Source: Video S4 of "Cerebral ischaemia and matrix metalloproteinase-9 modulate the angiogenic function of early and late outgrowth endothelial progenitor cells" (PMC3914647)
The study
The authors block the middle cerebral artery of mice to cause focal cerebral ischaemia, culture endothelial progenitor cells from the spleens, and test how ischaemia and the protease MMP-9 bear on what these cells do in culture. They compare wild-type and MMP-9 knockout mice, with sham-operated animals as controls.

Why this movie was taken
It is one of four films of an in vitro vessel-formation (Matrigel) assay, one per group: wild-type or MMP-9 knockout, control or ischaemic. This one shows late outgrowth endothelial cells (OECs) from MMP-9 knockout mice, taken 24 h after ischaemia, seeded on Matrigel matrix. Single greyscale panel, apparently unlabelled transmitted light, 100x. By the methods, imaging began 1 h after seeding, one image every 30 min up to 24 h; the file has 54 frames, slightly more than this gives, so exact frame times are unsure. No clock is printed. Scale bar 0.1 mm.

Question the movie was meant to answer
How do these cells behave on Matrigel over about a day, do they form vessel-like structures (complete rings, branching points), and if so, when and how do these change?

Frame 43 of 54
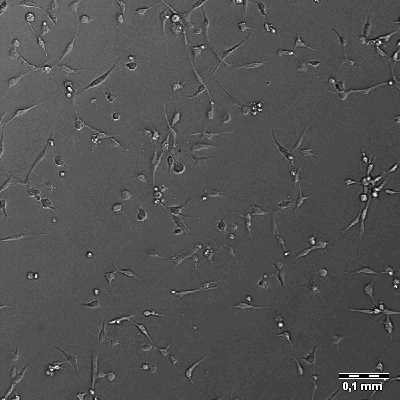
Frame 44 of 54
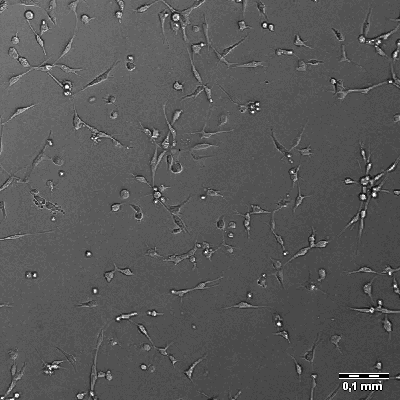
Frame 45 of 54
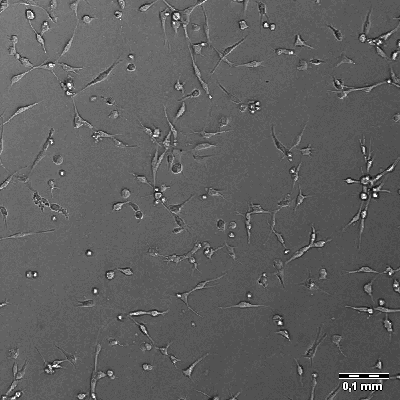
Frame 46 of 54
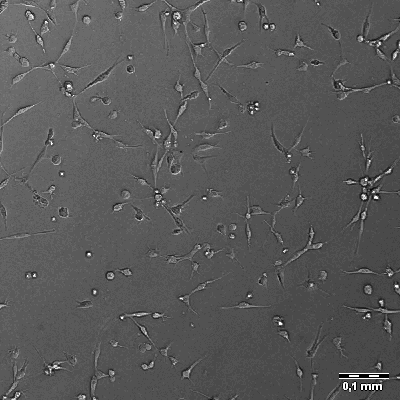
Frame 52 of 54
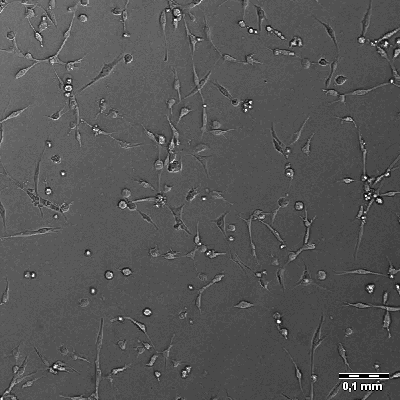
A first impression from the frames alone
Rounding and fragmentation appear concentrated at branching hubs while the spindle-shaped spokes persist. Seen: the upper-left hub rounds into a bright lobed body while its spokes remain. In the right-hand group, bright round cells gather at the core and in the lower arm; by frames 49-54 these become lobed and fragmented while several radial spindles stay elongated. Known: anchorage loss and crowding can cause rounding or death. Inference: the knockout cells may make branches but fail to keep the cell where several pulls converge, so failure would be nodal rather than along cords. The notes treat these as separate losses.

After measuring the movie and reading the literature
Dying cells at hubs, but not only there
In one film of a sparse vessel-like network some cells in crowded spots round up and break apart, but so do cells along strands and outside the network, and bright round cells also gather at junctions in wild-type films, so a special failure of hubs in knockout cells is not shown.

The question is whether cells of this sparse, poorly joined network fail selectively where several branches meet. The tests that would settle it, death per cell-hour by contact number with a death marker and a test of pull, cannot be run on this film. The one that could be run went mostly against the claim: at frame 54, 2 of 12 sites with three or more arms were bright, against 42 of 155 other sites, and frames 36 and 48 show no significant excess either.

Part of the first reader's description is real. In the star at the right edge, bright round cells sit in the core from about frame 34, and one beside the core breaks into granules at 51-54 while several spindles stay stretched. The upper-left junction carries bright bodies late, but a compact bead was there from about frame 12-16 and a second cell condensed beside it at 38-42. A cord still runs past at the last frame.

Break-up also happens away from hubs: in the star's lower arm at 49, in a round cell at 32, in a small clump outside the network, in a loose chain, and in two rounded cells at left. One measurement leans the other way. Ten events picked by eye had more contacts than random cells of the same frames: 1.9 against 1.21 (p=0.008) at the main ring, with p=0.15 and 0.07 at two other ring sizes. Events with three or more arms were 2 of 10 against 0.62 expected (p=0.12), and not significant at the other sizes. The list was not blind, touching debris counts as contact, and two scores may belong to neighbours. Contact may matter; hubs as such are not shown to.

The feature is not peculiar to the knockout film. In both wild-type films, bright round cells sit on inspected nodes that persist, although bright bodies show no hub excess there either. Thick nodes of stacked cells are described for normal networks. The paper reports poorer networks in knockout cells and roughly level late branching points in this group.

My reading is scattered rounding and death, perhaps helped by crowding, in a culture the supplement describes as lacking serum and factors. That the fragments are dead, and what causes it, are inferences. With one film per group, nothing here concerns MMP-9. I found no paper on death by position, but the observation itself is ordinary.

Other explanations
1. Crowding: cells touching or stacked on others lose matrix contact and round up, any genotype (about 20%). For: mean contacts of the ten events; two crowded central sites; nodes thick with stacked cells in normal networks, a check. Against: significant at one radius of three, list not blind, some events outside the network.
2. Hub-specific failure from converging pull in knockout cells (about 5%). For: one star-core cell, frames 51-54. Against: hub excess not significant at any radius (p 0.11-0.52) and absent for bright bodies (p 0.31-1.0); lower arm breaks first; no force measured; bright cells also on wild-type nodes.
3. Mitosis or temporary rounding as the main cause (about 5%). For: the upper-arm tip goes lobed, then elongates. Against: granules at the star core; debris at (258,110) lasts from about 34 to 54.
4. Brightness or focus change at 44-46: adds to brightness, cannot explain break-up.

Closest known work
PMC12074657 (opened, passages only) is the nearest: time-lapse of HMEC-1 networks on Matrigel; cells climb on one another to give thin branches and thick nodes, and branches decline by merging. Same: stacking at nodes, late remodelling. Differs: human line; no death at nodes in the passages read. Left as new: only a description of break-up in a core, a cord and outside the network in one knockout film.
PMC3914647 (opened; source): same movie, branching-point counts, nothing on death by position.
PMC9600603 (opened, passages only): HUVEC Matrigel assay; nothing on death at nodes in passages read.
PMC4957214 (search opening only, not opened): serum withdrawal kills presenilin-1-null but not wild-type brain endothelial cells; a lead only.
Searches found no paper on node-restricted death in MMP-9-deficient networks; open-access titles and abstracts only.

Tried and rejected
First bright-spot detector missed the visible upper-left hub and was dropped; its replacement marks both hubs. An automatic fragment-cluster detector also fires on spindles and textured cords, so its counts are not used as death rates; candidates were checked by eye. One script gave no output. Fig. S4 could not be opened. Not run because cells cannot be tracked reliably without a nuclear label: death per cell-hour by contact number. Not possible from the film: death marker, force or myosin test.

